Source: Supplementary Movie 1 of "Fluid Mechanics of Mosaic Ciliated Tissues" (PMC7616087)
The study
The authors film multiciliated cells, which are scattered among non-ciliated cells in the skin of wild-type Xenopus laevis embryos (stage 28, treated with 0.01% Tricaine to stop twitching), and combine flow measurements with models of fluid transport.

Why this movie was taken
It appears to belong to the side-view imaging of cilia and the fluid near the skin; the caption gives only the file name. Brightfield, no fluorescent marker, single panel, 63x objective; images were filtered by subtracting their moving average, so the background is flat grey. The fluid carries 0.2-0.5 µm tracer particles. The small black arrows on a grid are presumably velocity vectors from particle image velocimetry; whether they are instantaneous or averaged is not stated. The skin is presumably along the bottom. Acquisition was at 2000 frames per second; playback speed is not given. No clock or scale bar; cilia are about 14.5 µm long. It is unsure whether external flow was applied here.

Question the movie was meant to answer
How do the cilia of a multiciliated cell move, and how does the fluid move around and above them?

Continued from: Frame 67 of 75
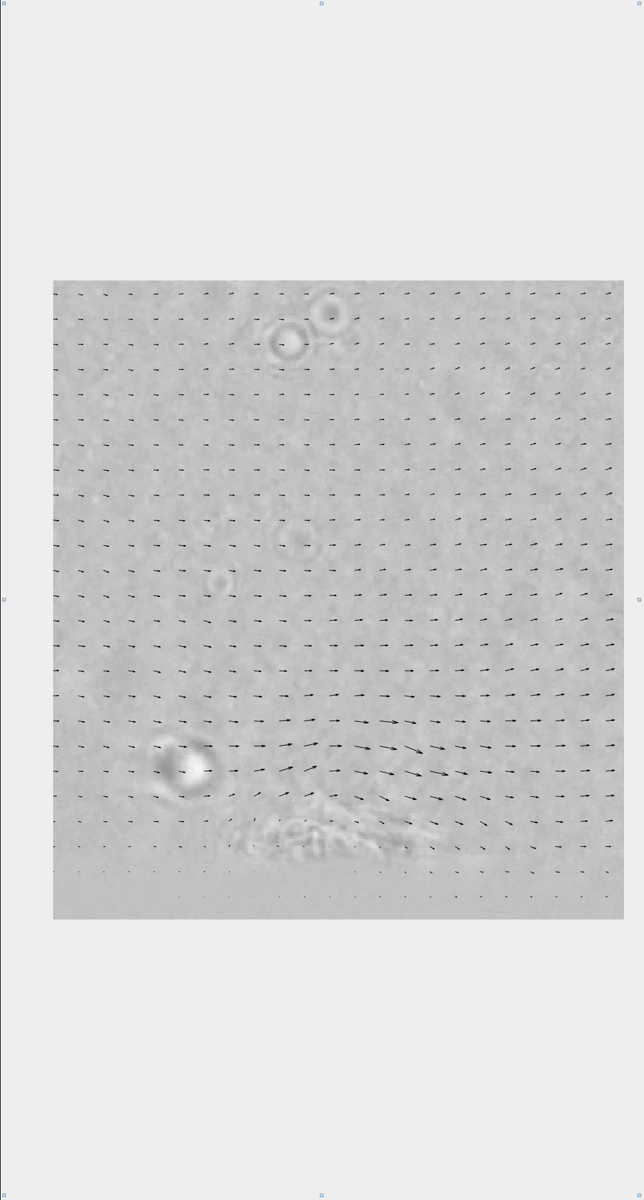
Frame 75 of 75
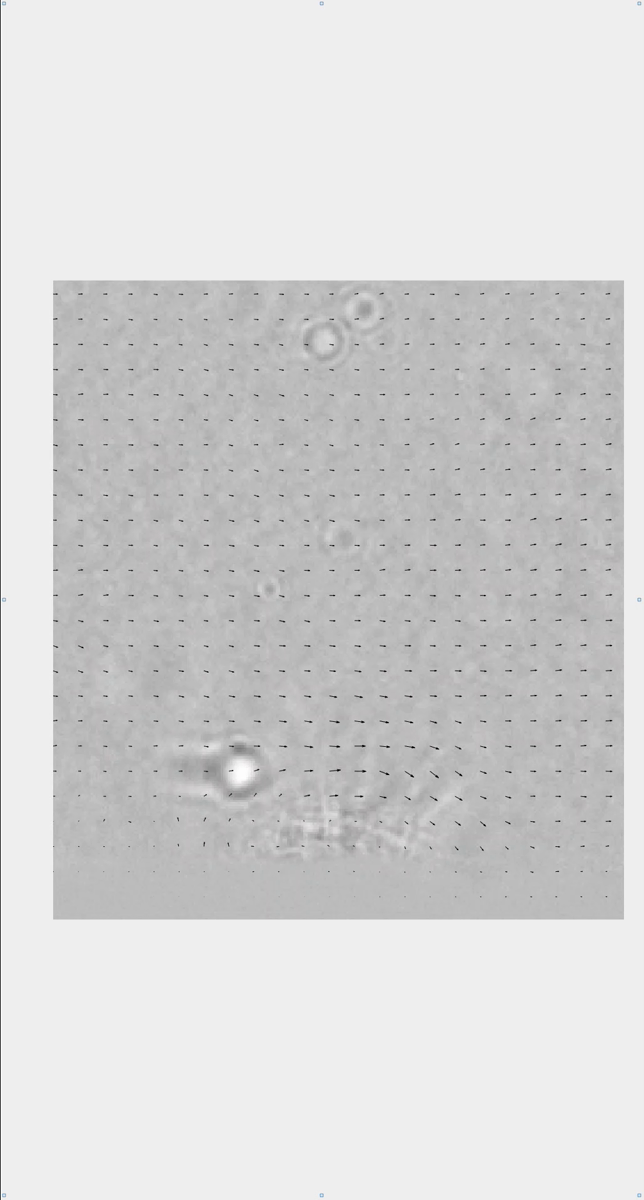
The multiciliated cell drives another strong push, and the large upstream body enters its pumping zone. Upright shafts appear over the downstream half of the tuft, then lean downstream and end as long, tilted profiles at its edge. As they sweep, particles speed up at every tracked height, by about a third just above the tuft and by less far away. Fluid without inertia should respond in this way, almost at once and more weakly with distance. The vectors shorten instead, again out of step with the particles, so they do not mean that the push is fading.

The body, which had lagged, speeds up most. It now covers about a third more distance than the highest rings and nearly matches the middle-height particles. Its height barely changes, so nearing the tuft, together with the new push, probably explains the gain. This strengthens the case for local ciliary pumping, although the distant drift still allows a broader stream.

Closest to the skin upstream, curved profiles still creep upstream, and short vectors stand outward or lean back with them. Recovering cilia remain active beneath the push, but the nearby body could also disturb tracking there.

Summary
A multiciliated cell moves fluid because its cilia sweep extended in one direction and return closer to the no-slip skin. With viscosity dominating, this asymmetry gives net flow. Times are frame numbers, since playback sampling is unknown. The cell pumped throughout. Fluid rose at the upstream edge, ran fastest just above the cilia and turned toward the skin downstream. The particles pulsed: they were fastest near frames 20, 38, 56 and 73, about 17–18 frames apart, and slowest near 6, 32, 47 and 64. Tall shafts swept downstream around the last three peaks (38–42, 50–61, 70–75). Low profiles at the upstream edge crept upstream in nearly every frame.

The first large body traced the arch. It covered about twice the distance of the highest ring in frames 1–19, then descended beyond the tuft by frame 35. The second drifted slowly upstream of the tuft and sped up as it arrived during the last push (67–75). Distant particles drifted on throughout with only a weak pulse, so other ciliated cells or imposed flow may add a broader stream.

The drawn vectors grew from nearly zero in frames 1–8 without a matching change in the particles, and afterwards were about half a cycle out of step with them. Their arch agrees with the particle paths, but their pulsing cannot time the strokes.

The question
This movie answers it largely. Fluid is drawn outward upstream, driven along the skin above the cilia and returned toward the skin downstream (19, 35, 53, 75). The first body independently confirms this path. Middle-height particles outran the highest rings (53–75), and the pulse was weaker with height, so the push fades far away but is felt several cilium lengths above the skin.

Cilia move in two ways. Tips and upper shafts sweep downstream with the fluid pulse, while profiles beside the skin at the upstream edge return upstream about a fifth as fast. This fits a fast, extended effective stroke and a slow, low recovery. No single cilium can be followed through a whole beat, so its frequency, absolute flow speed and the tuft's exact share of the distant flow remain unresolved.

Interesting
First, strokes overlap within one cell: low profiles kept returning upstream even while tall shafts swept and flow peaked (38–42, 53–58, 70–75). One could be followed for over 20 frames, longer than the interval between pulses. Successive pulses may therefore come from different groups of cilia, or the profiles may be a wave passing from cilium to cilium. I am confident of the phase offsets and unsure which explanation holds. Sparse labelling of cilia with high-speed top-view phase mapping would test it.

Second, short vectors near the skin at the upstream edge lean backward in most frames. They match the recovering cilia's own motion, while fluid at the same height just outside the tuft moves downstream. A shallow recirculation is therefore not shown here. Tracking smaller beads among the cilia, with cilia labelled separately, would settle it.

Third, the first body fell by more than half a cilium length between frames 19 and 35. Pumping may bring particles or secretions toward the non-ciliated skin downstream. The descent is clear, but it is one body and its function is a guess. Mapping bead approach and attachment around many tufts, with beating normal or blocked, would test delivery.

